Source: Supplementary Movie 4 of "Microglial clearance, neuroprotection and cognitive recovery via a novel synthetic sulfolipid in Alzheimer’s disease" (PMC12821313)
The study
The authors test what Sulfavant A (SULF A), a synthetic sulfolipid they earlier reported to bind the receptor TREM2, does to primary mouse microglia in culture and to a mouse model of Alzheimer's disease.

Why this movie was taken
It is one of two movies of treated co-cultures; Movies 1-2 are the untreated controls. Primary cortical neurons from wild-type newborn mice were co-cultured with purified primary mouse microglia (1:2 neurons to microglia, on day 11 in vitro) and given 10 µg/mL SULF A. Single panel, greyscale transmitted light (it looks like phase contrast); no fluorescent marker is mentioned. Zeiss Observer Z1, one image every 20 min for 24 h; the file has 71 frames. No clock, scale bar or labels are visible in the frames supplied, and nothing marks which cells are microglia or neurons.

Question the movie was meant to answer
How do the shape and movement of microglia and neurons behave over a day with SULF A, compared with untreated co-cultures?

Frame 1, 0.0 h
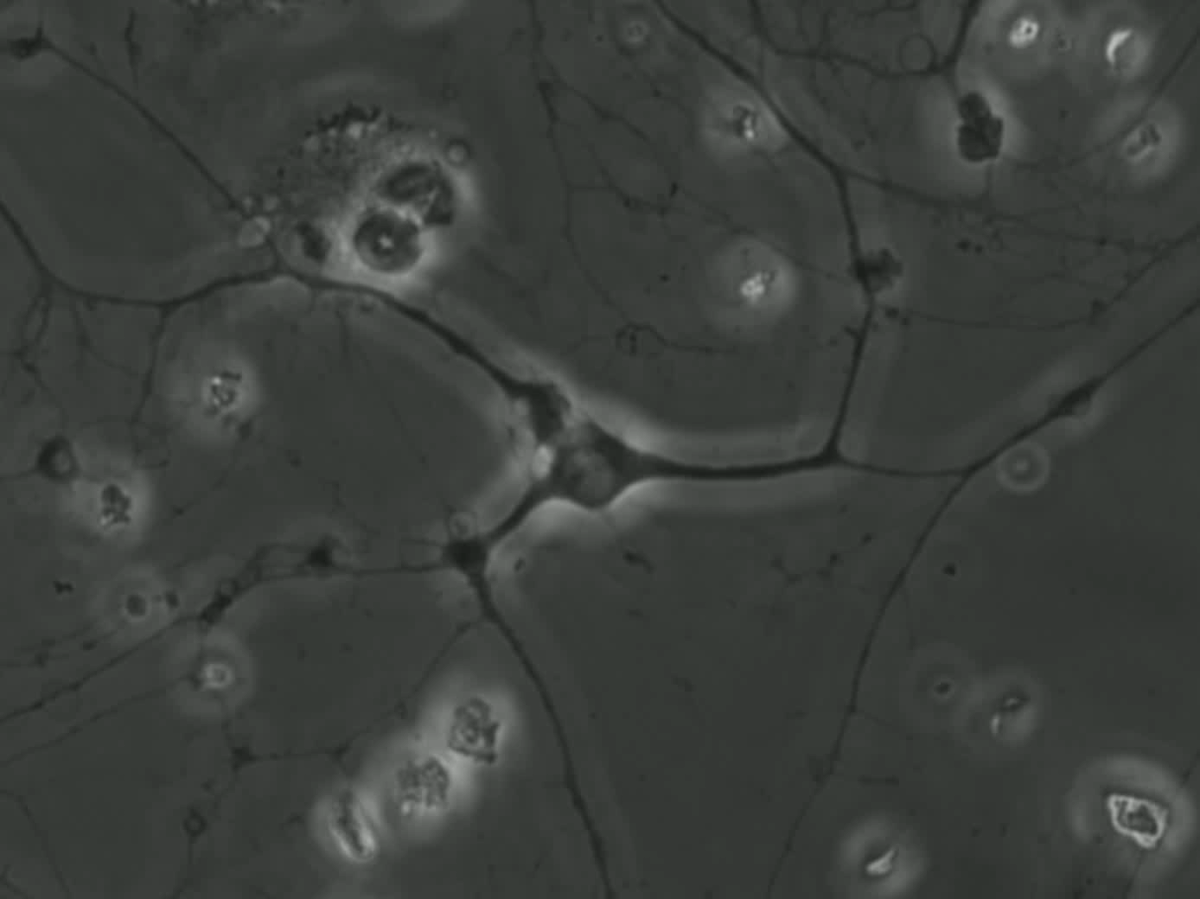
This culture brings together two cell types that constantly interact in the brain. Cortical neurons carry signals along neurites that microtubules hold in shape and motors keep supplied. Microglia, the resident macrophages, use actin-driven protrusions to crawl, probe neurons and engulf debris. In other work, the microglial receptor TREM2 senses lipids and signals through DAP12 and SYK to support survival, motility and phagocytosis. SULF A is reported to bind it, so the movie asks how a day with the compound affects microglial behaviour and whether the neurons keep their shape.

At the start, a large neuron, identified here by shape alone, looks intact: its soma shows a pale, round nucleus and sends out thick, smooth, tapering processes that branch into a fine network. Some thinner neurites carry swellings, which could be varicosities, early degeneration or attached debris. A smaller dark body sits against the soma, perhaps a microglial cell or another neuron. Beside one long process, a broad granular cell holds large round inclusions, so it is probably a microglial cell loaded with engulfed material, though a dying, vacuolated cell would look similar. The compact, haloed bodies scattered around are probably dead cells or debris, potential phagocytic targets, but some may be rounded microglia. One frame cannot show motility or any drug effect.

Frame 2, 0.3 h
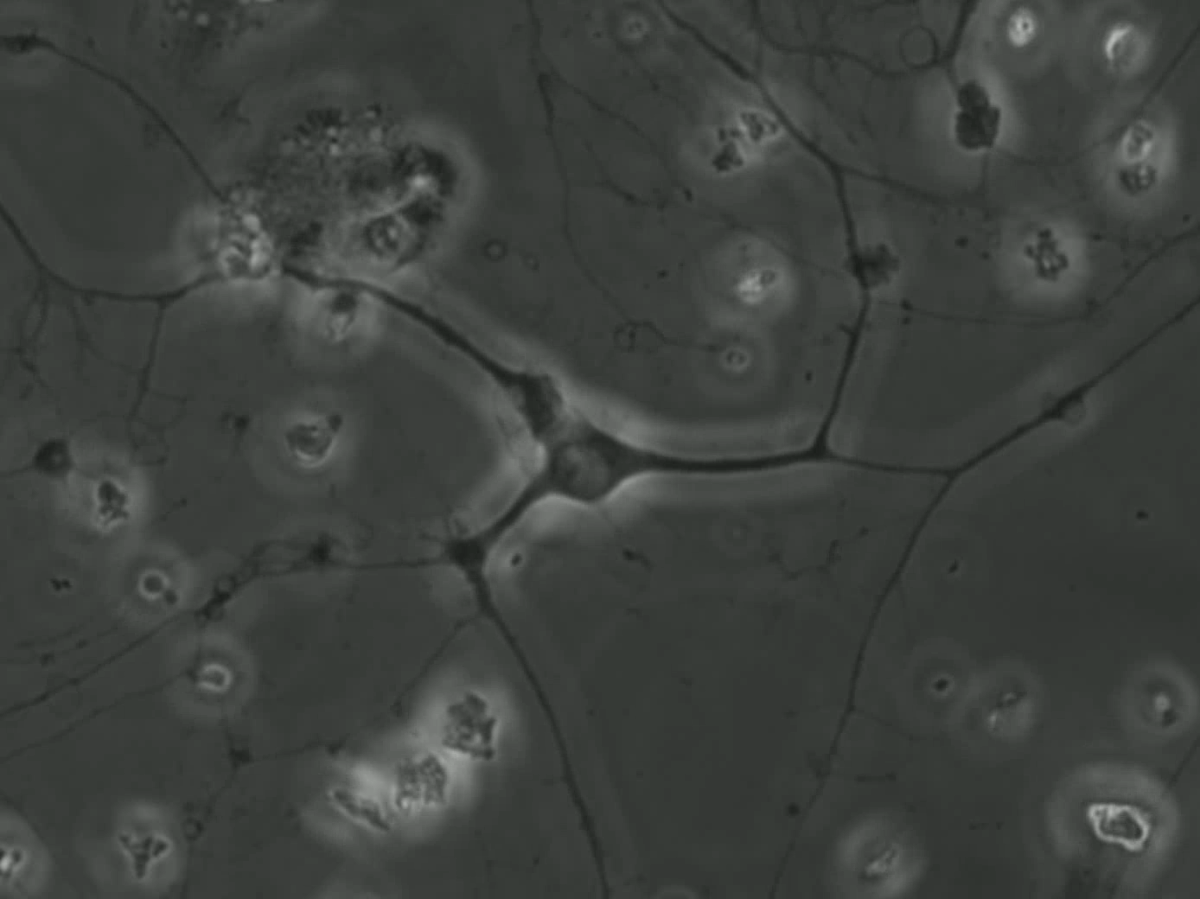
The neuron holds its form while a shower of small haloed bodies reaches the culture surface around it. At least five appear within 20 minutes in places that were empty, between the neurites and against them, and others change outline or turn from bright to dark. Loose bodies settling from the medium would do this more simply than many cells crawling in at once, so most are probably dead cells or debris, potential phagocytic targets. Some could be rounded microglia, and 20-minute gaps make identities uncertain. Beside one branch, two dark clumps now lie where one bright body lay.

The broad granular cell has reorganised its contents: its two large, round inclusions have become irregular and less distinct. That suits a live phagocyte moving or processing cargo, but a dying cell could also do it. Beside it, a cluster of vesicle-like bodies now covers part of the neurite, and a small body touches its lower side. This is contact, not shown engulfment.

The soma and thick processes remain continuous, so their supporting cytoskeleton is probably intact. No drug effect can be inferred yet.

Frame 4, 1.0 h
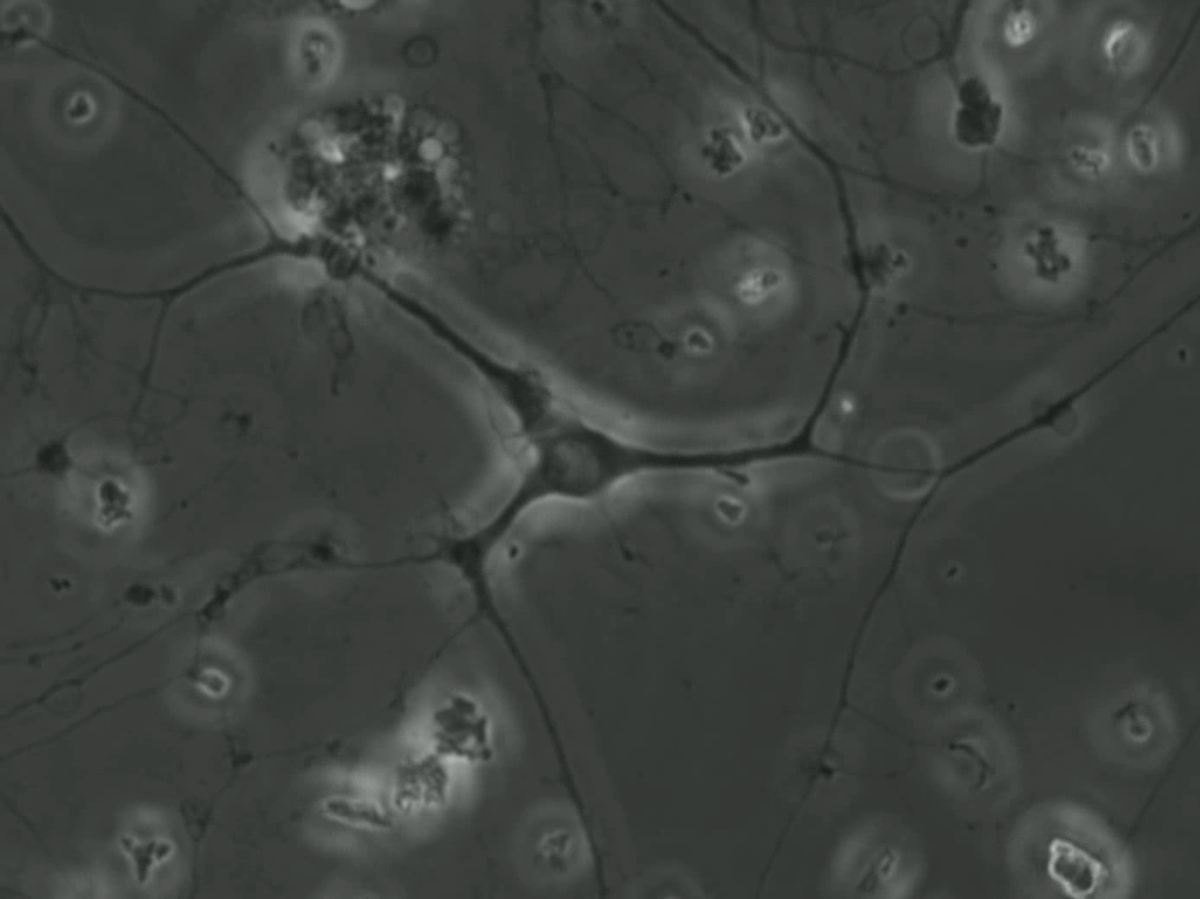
The large granular cell is alive and actively remodelling, most likely a cargo-laden microglial cell. It draws in its spread body and becomes compact within 20 minutes, its vacuoles regrouping, which takes coordinated actomyosin contraction and membrane traffic that a dying cell would be unlikely to sustain. The vesicle cluster beside it was probably part of this cell, because it leaves the neurite as the cell gathers in.

The neurite it uncovers is continuous, branch point included, so contact did not sever it. Contact is not fully lost, though. At 0.7 h a dark body and a pale vesicle sit on the neurite, close to where a small body touched it before, and by 1.0 h the cell's edge overlaps them, with thin, looped material below. The cell may be reaching for a small body, or these may be its own lobes. A haloed body nearby has gone, probably loosened or carried off.

Among the small bodies, one with a strong halo creeps steadily and a touching pair separates, whereas several dark clumps barely change and may be dead or resting. The neuron's right-hand junction moves farther toward the soma than the soma itself shifts, so the branch between them shortens slightly, consistent with tension.

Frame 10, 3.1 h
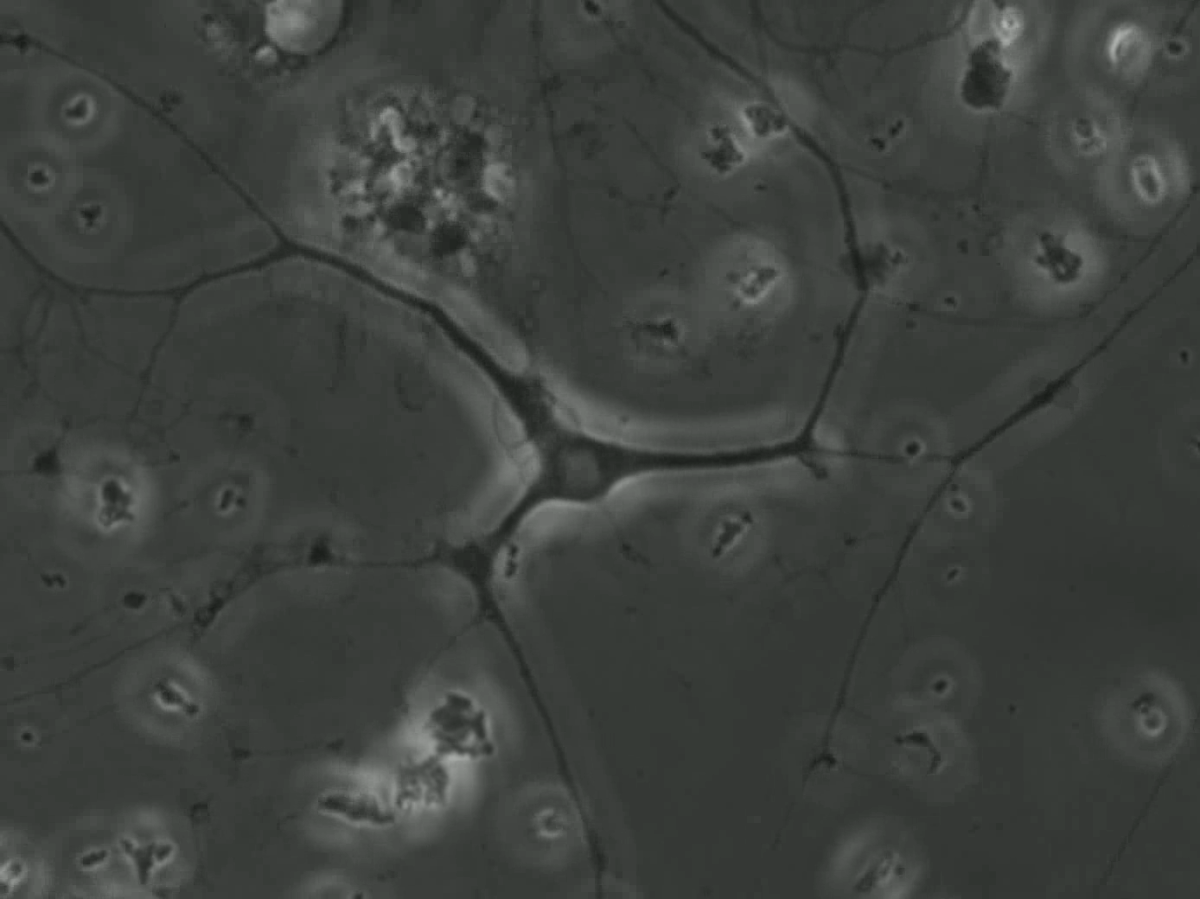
The cargo-laden microglial cell clears the neurite and shifts along beside it without harming it. By 1.4 h the dark body has left the branch, so it was part of this cell's edge or a small body the cell picked up, and the uncovered neurite is unbroken. The cell then edges along the process, its vacuoles and dark inclusions continually rearranging. That fits active membrane traffic in a living phagocyte, though digestion cannot be seen.

Another vacuolated cell, probably a second loaded microglia, enters above it carrying one huge, round inclusion. A thin strand near this newcomer reaches the neurites at 1.7 to 2.1 h and is gone by 2.4 h, perhaps a probing protrusion.

Small bodies keep arriving from the medium: the faint ring over a thin neurite at 1.0 h comes into focus as a compact body that then stays put. New arrivals are therefore not proof of crawling. The body below the right-hand process changes outline, becoming elongated, while several clumps stay still, including a chain of three haloed bodies below the neuron. Such stillness suits dead material waiting to be cleared. The neuron's soma and main branches hold.

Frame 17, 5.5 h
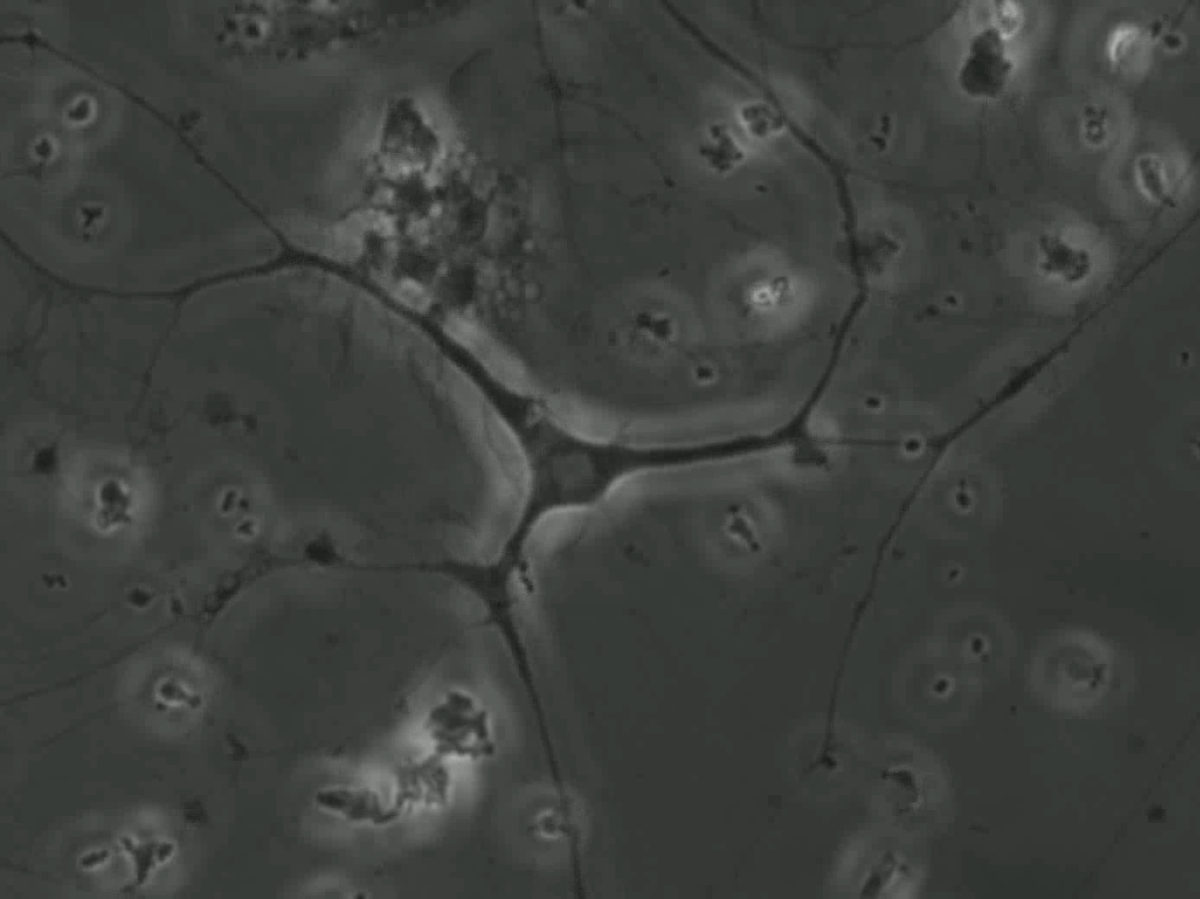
The cargo-laden microglial cell returns to the neurite, so it patrols this stretch repeatedly. After hours of mostly internal reshuffling, it extends toward the process from about 4.1 h and presses against it by 5.1 h. Its round body becomes elongated, with a dark lobe left at the far end, consistent with actin-driven protrusion in front and a trailing, contracting rear. A filmy fringe appears beyond the neurite at 5.1 h and is largely withdrawn at 5.5 h, perhaps a brief probe across it. The neurite stays continuous, so this still looks like contact without engulfment.

The second loaded cell's huge inclusion slides out of view before the cell spreads flatter, so its loss does not show digestion.

The neuron's lower junction is drawn along its descending process, probably by changing tension, while its main branches remain intact. Its finest branches fare less well: a thin looped neurite between the right-hand branches, plain at 2.1 h, is reduced to remnants by 4.5 h and cannot be followed at 5.5 h, suggesting thinning or retraction where debris has settled on it. One small haloed body shifts abruptly after 5.1 h, by crawling or drifting.

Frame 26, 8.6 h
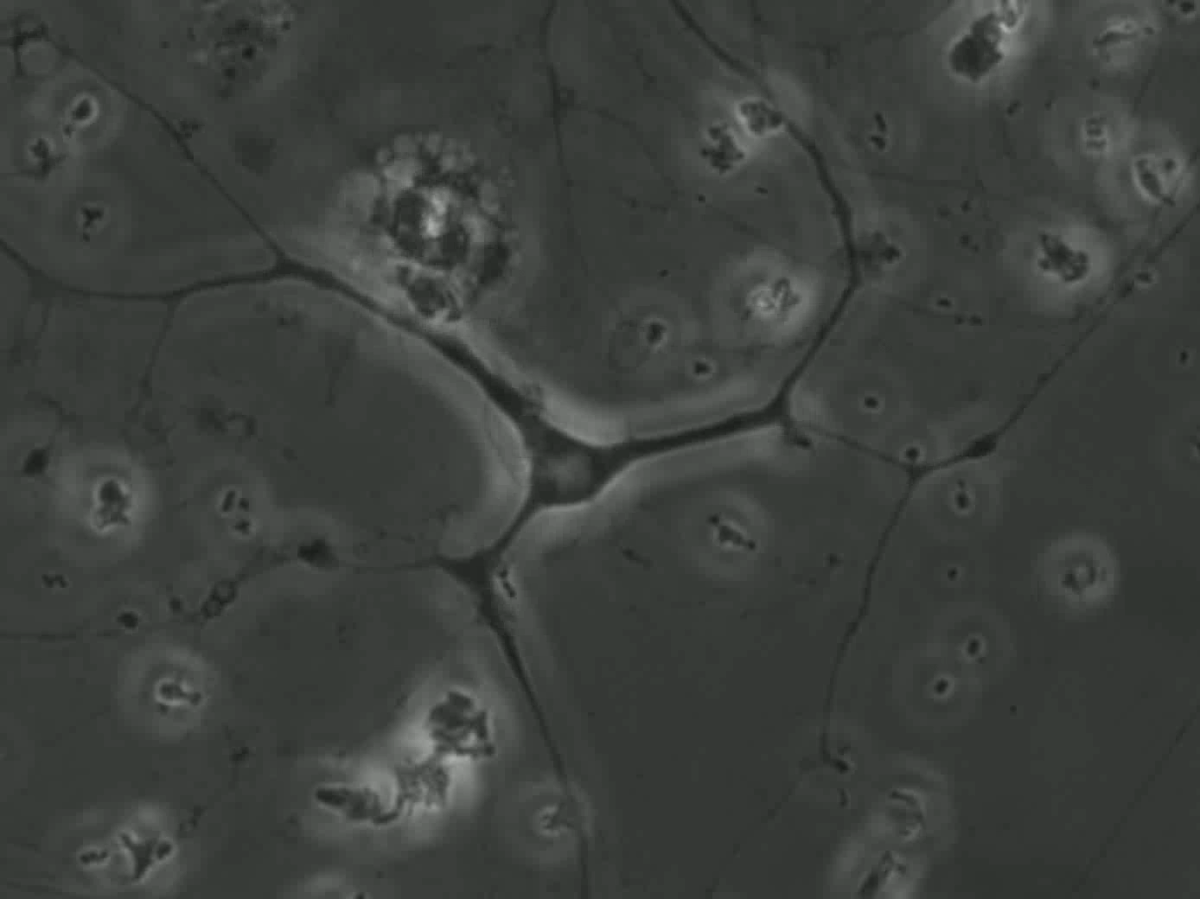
The cargo-laden microglial cell draws itself into a ball, slowly and then quickly. Until 7.5 h it stays spread along the neurite, shuffling dark, rounded inclusions. Most are probably phagosomes, but one ringed body with a dark centre, clear at 6.5 to 7.5 h, may be the nucleus with its nucleolus. A few vesicles briefly overlie the neurite around 6.2 h. By 8.6 h its far lobe has been pulled in and pale vacuoles ring a dense centre, with one dark lobe still beside the neurite. Actomyosin contraction with loss of adhesion would do this. It may be another compaction like that near 1.0 h, but rounding before death or division is possible. The neurite beneath remains continuous.

The neuron's main framework holds while its finer network is retensioned. The right-hand branch point shifts toward the soma and the thin link beyond it slants. A dark swelling on the outer neurite slides toward the nearby junction, more like a small migrating cell or a moving varicosity than passive shift alone. Between the branches, one of two touching dark bodies is gone by 8.6 h and a thin, round outline lies beside the other, perhaps a vesicle or an emptied remnant.

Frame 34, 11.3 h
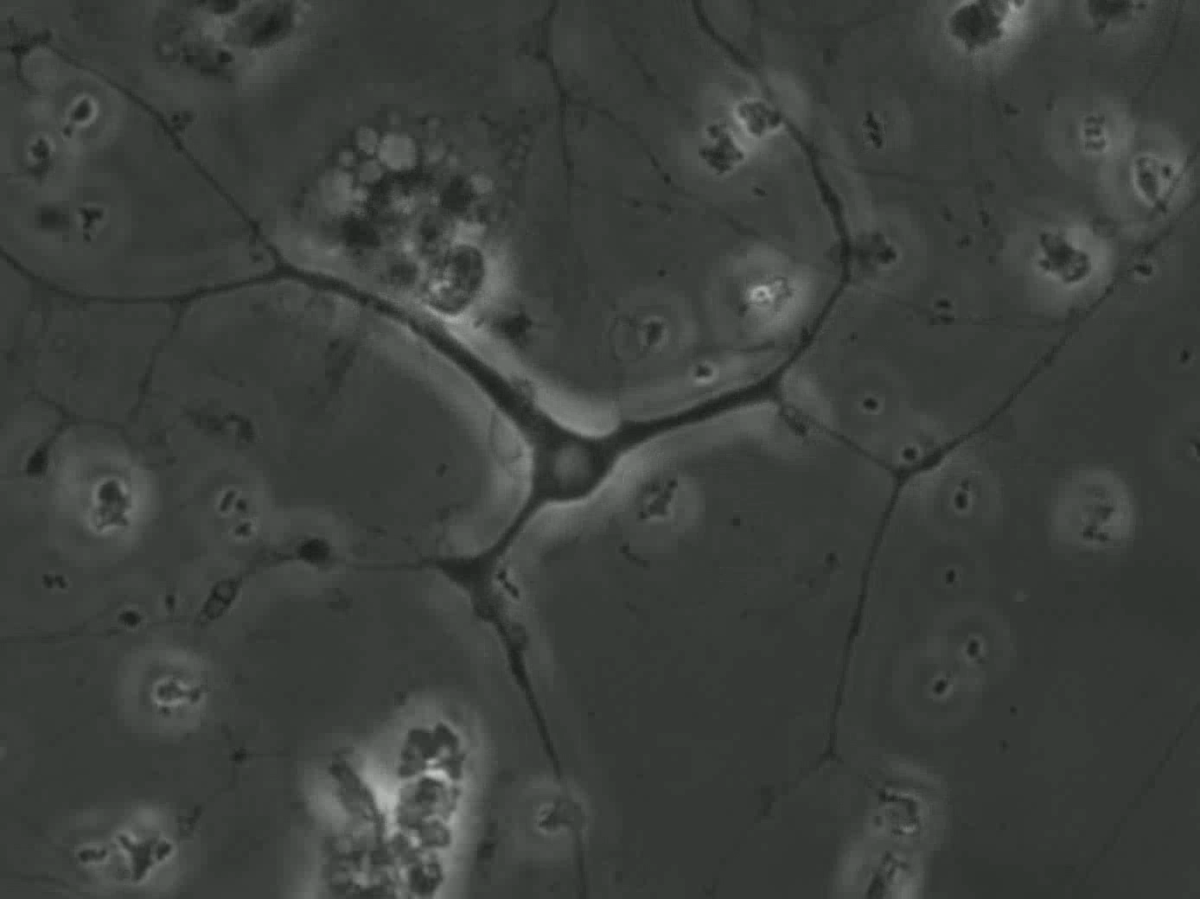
The cargo-laden microglial cell re-sorts its contents rather than dividing or visibly bursting, so division after the 8.6 h rounding now looks less likely. From 8.9 h its dense centre moves toward the neurite while pale vacuoles gather at the far side. By 11.3 h a sharply outlined oval body presses near the process, and one vacuole has enlarged. Vesicle fusion and motor transport could do this. The oval could be compacted cargo, the nucleus region or a separate cell in contact. The vacuoles are also loosely scattered, so slow degeneration remains possible.

Below the neuron, another large granular cell arrives within 20 minutes after 11.0 h, beneath the chain of three haloed bodies. The chain had kept its place and shape for about ten hours, so it was probably inert debris. It is now tipped into upright columns against the newcomer, the start of what looks like debris collection by a phagocyte.

Between 10.6 and 11.0 h a small haloed body jumps toward the soma. It had only turned on the spot for hours and keeps its outline, so it is probably loosely attached and drifting rather than crawling.

The neuron's main branches stay continuous. The outer swelling slides up to its junction, and the process below straightens, consistent with sustained tension.

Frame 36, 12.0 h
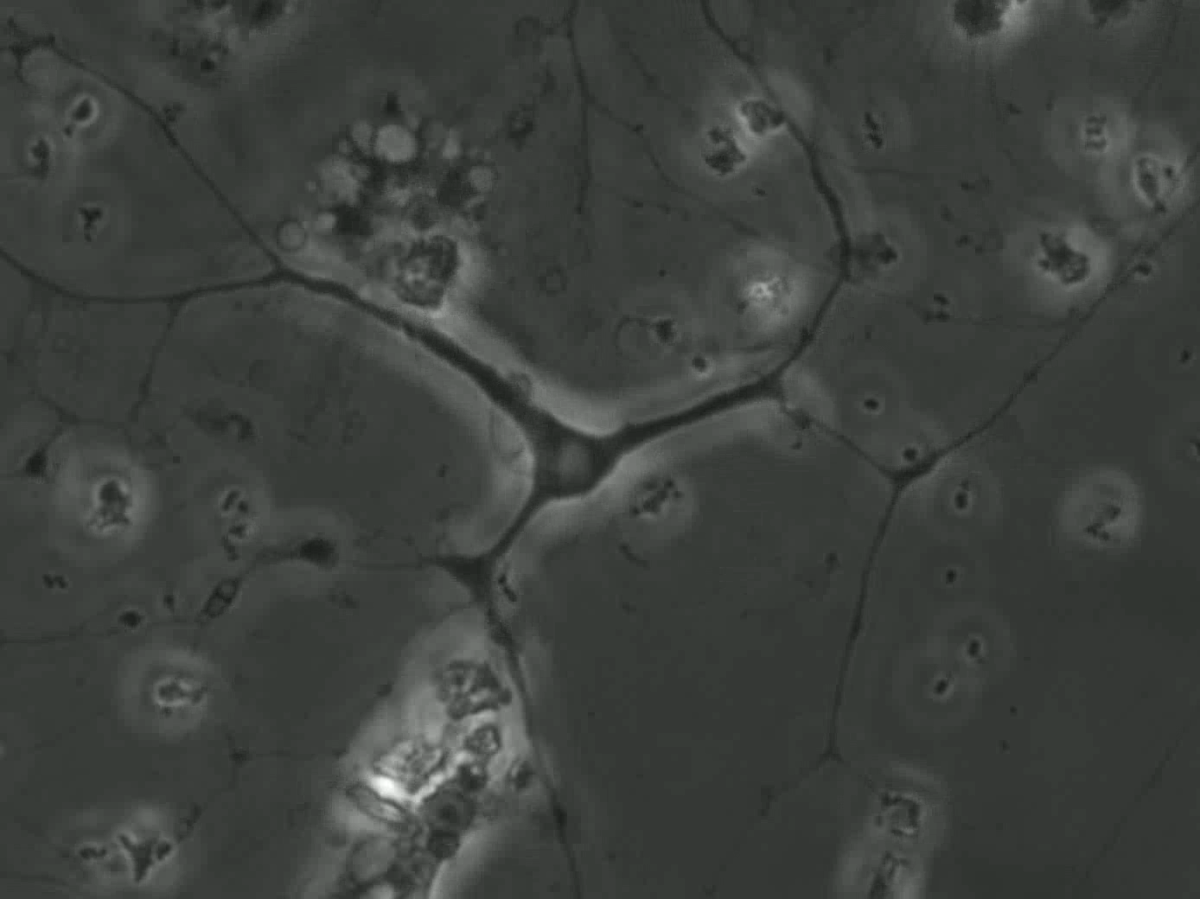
A newly arrived phagocyte, probably a microglial cell, gathers up debris and carries it onto the neuron's descending process. The three bodies that had lain still below the neuron now travel together toward the junction, about one soma width in 40 minutes. By 12.0 h they lie within or on a broad, tapered outline pressed against the process. Still bodies that start to move together only once a cell reaches them are being carried, by actin-driven crawling of that cell, though whether they are inside it or on its surface cannot be seen. The small haloed body lower on this process, also still until now, leaves its place by 11.7 h and lies as a dark body at the cell's edge by 12.0 h, so it too is probably being collected. The neurite bows slightly toward the newcomer, consistent with adhesion and pulling, but stays continuous.

The cargo-laden cell's oval body slides along the neurite and becomes irregular and granular, favouring mobile cargo or a touching cell over a fixed nucleus. The dark body beside it has gone by 11.7 h. A fine neurite nearby shifts sideways, perhaps as tension changes.

